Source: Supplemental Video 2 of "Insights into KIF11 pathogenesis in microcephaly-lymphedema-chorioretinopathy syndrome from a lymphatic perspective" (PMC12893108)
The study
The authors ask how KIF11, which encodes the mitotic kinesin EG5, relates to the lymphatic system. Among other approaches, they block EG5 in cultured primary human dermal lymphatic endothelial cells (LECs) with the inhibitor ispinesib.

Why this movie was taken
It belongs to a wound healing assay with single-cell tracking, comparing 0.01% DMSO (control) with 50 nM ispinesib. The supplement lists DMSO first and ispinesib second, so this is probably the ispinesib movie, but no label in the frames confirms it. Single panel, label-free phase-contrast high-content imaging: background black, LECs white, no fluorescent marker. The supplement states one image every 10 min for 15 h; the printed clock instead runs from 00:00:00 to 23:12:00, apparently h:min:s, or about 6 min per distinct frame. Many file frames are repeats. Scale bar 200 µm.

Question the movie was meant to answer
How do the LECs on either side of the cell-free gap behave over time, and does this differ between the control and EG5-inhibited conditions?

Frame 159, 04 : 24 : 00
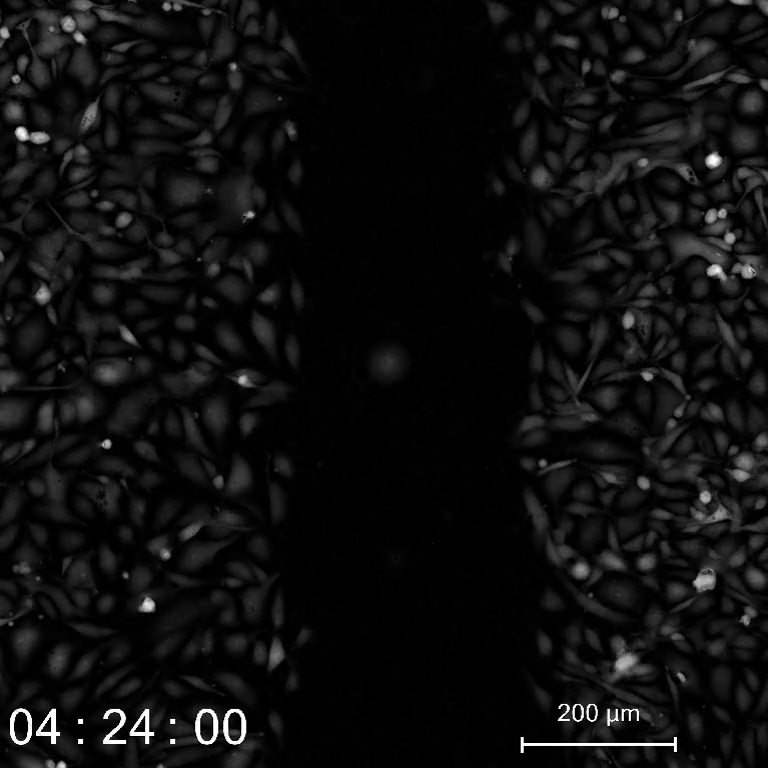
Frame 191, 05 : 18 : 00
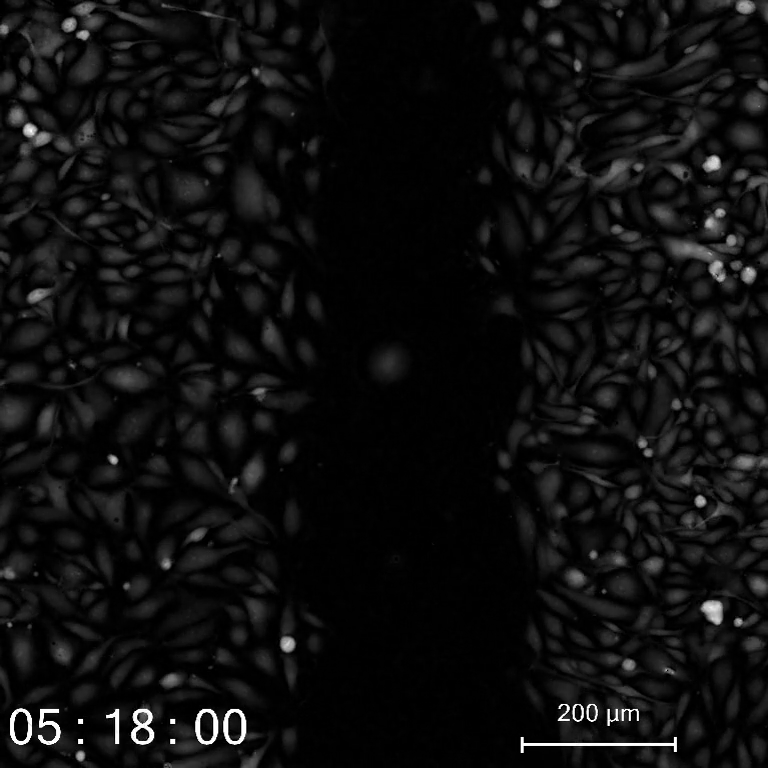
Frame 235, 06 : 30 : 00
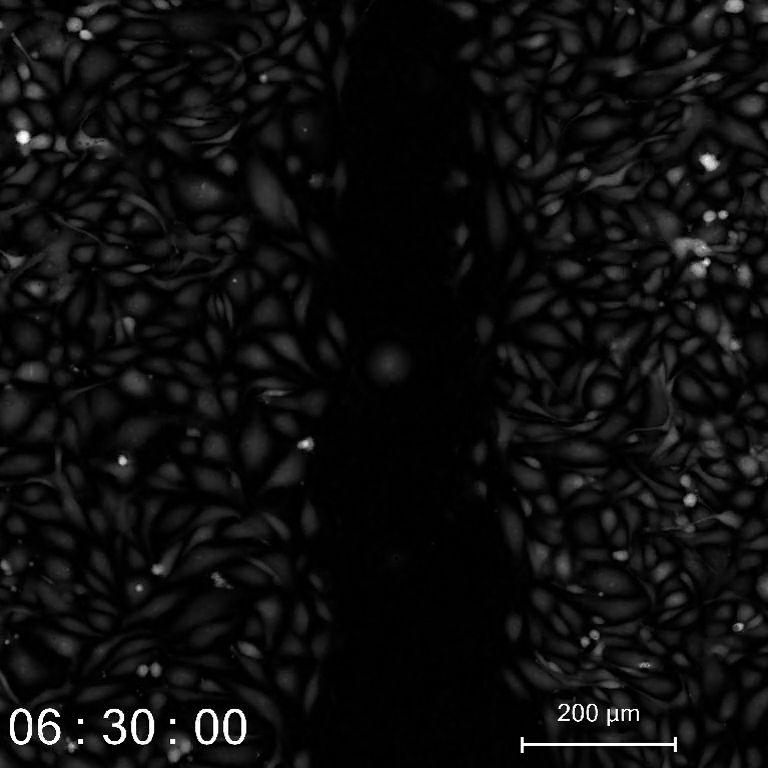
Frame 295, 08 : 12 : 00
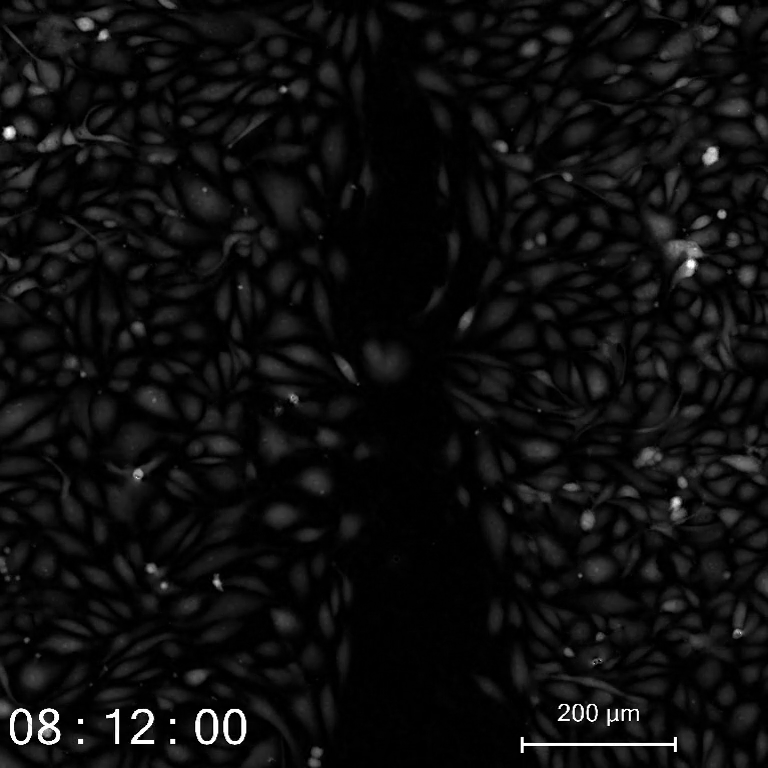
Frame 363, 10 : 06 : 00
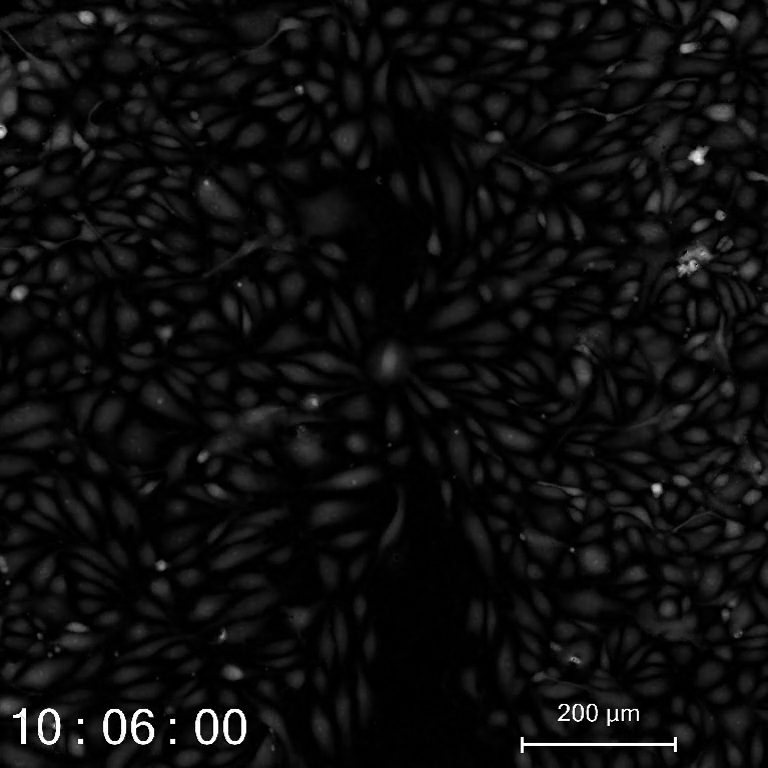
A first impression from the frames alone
LECs from both sheets form an aster centred on a stationary disc, and the convergence starts before contact. Seen: edge cells begin pointing toward the disc at about 06:30-07:54. On the far front, neighbours fan back from a focal point that is still tens of micrometres short of it. By 09:06-10:06 elongated cells surround it radially, and the fronts first meet here. Elsewhere along the gap, front cells are oblique or parallel to the edge. Known: endothelial sheets behave partly like nematic materials, and a full radial aster (+1 defect) is usually unstable unless something anchors it. Inference: the disc may pull the fronts in by adhesion, deposited matrix, substrate strain or a soluble cue, and so set where closure begins. Contact of unresolved thin lamellae with the disc before the cell bodies arrive could explain the apparent action at a distance. Chance convergence at the narrowest point is the main alternative.

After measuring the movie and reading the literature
Migrating cells form a star around a disc
As two sheets of lymphatic lining cells closed a gap, the cells ended up arranged like spokes around the one round object in the gap, but one object in one movie cannot show that it caused this, and similar, sparser patterns formed in the other movie without a disc.

The test this claim needs, several discs against matched disc-free gaps, cannot be run: there is 1 disc in 2 movies. Everything about cause is therefore untested.

Two sheets of human lymphatic endothelial cells close a gap holding one round object. The movie is the DMSO control: Figure 7B prints this field, disc included, under that label. The pattern is not a drug effect.

The aster is real. Cells end up arranged as spokes around the disc, and a blind scan of the field finds its most radial point within a few pixels of it at the peak (S 0.87 at frame 361; best elsewhere 0.61). Along this movie's closure line, sustained radial order occurs only at the disc and the bin just below it; the other 5 of 7 bins reach S 0.6 in at most one sampled frame each. But in the disc-free ispinesib movie about two sites also form radial junctions, with fewer cells and S up to 0.86. One lies near stray rounded cells, and the drug differs, so this is an imperfect control. It still shows that a disc is not required.

Before contact, only the right front converges. Its cells align with the disc's direction better than matched points on the same front in 10 of 11 sampled frames, though sites are few and the disc-free movie occasionally matches it. The left front is barely radial. Where the right fan aims is not settled. My first estimate seemed to exclude the disc, but cells simulated as aimed at the disc gave the same answer, so I withdrew it. A better estimate puts the focus 49-97 um short at frames 261-293, marginally different from a true aim at the disc (p 0.02-0.10), and compatible with it from frame 301. Fans of similar sharpness occur away from any disc, and leader-directed alignment is published for endothelium (PMC4776176). I favour an ordinary edge fan at about 65%, and put true action at a distance at about 15%.

Closure does not clearly begin at the disc; the top of the field is as narrow or narrower. The disc does not block cells: one crosses its outline and another sits over it. Whether it lies in the cell plane is unresolved.

Whether the disc pins the aster after contact is about 40%. The paper mentions neither disc nor aster in the passages searched. Imposed +1 defects are known in fibroblasts on ridges (PMC10372565), so pinning by an isolated object would be a new case of a known kind. Beads, fixed cells and matrix dots in replicate gaps would decide.

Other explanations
A. Before contact. The disc attracts the front at a distance (soluble cue, matrix, strain, or contact by unresolved lamellae): about 35% in all, of which true action at a distance about 15%. For: S toward the disc exceeds all same-movie matched points in 10 of 11 frames; right-front speed at disc level is the highest of 11 bins in two consecutive intervals, 37 and 33 um/h at 249-309. Against: few independent sites; the disc-free movie occasionally scores as high; the left front is hardly radial; the substrate is fibronectin-coated glass, on which long-range strain is unlikely (inference).
B. After contact. Chance meeting of two fans at the disc: about 60%, including an out-of-plane disc with no effect (about 15%). For: about two disc-free junctions of comparable S in the other movie. Against: no comparable disc-free junction in this movie (0 of 5 other bins). For out of plane: cells cross the image and signals superimpose. Against: it becomes diffuse once covered and one cell stays centred on it.
C. Effect of ispinesib: rejected, this is the DMSO movie.
D. Image artefact or splice: rejected for the cell pattern, which changes smoothly over many distinct frames.

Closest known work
Nearest: PMC4776176 (opened at passages): endothelial leader cells with followers aligned toward them, alignment decaying over about 250 um. Same: fans behind the edge. Differs: no object in the gap, no closed aster.
PMC10372565 (opened at passages): 1.5 um ridges impose +1 defects on fibroblasts. Same: a substrate feature can fix a +1 pattern. Differs: ridges guide every cell; no gap.
PMC12518141 (opened at passages): +1/2 and -1/2 defects in endothelial layers under flow. Differs: no anchoring object.
PMC7723264 (abstract only): keratinocytes bypass immobile obstacles. Differs: no convergence described in the abstract.
PMC8478414 (abstract only): fibroblasts align radially at the boundary of circular patterns.
Left as new: an isolated object at the centre of a junction between two fronts. None found in checks, which search titles and abstracts of open papers only.

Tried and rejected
Withdrawn: least-squares fan focus, which failed its control because axis noise draws the solution toward the cells. The angular focus replaced it, with weaker conclusions. Failed: first front detection; the replacement still has spikes, and left-front speeds near the disc are contaminated by unmasking the disc after frame 270, so are not used. Two scripts crashed on sparse regions (partial output of 13 not used). Speck-versus-disc drift failed, the speck maximum sat at the crop edge, so the disc's plane is unresolved. Rejected: that fronts first meet at the disc.

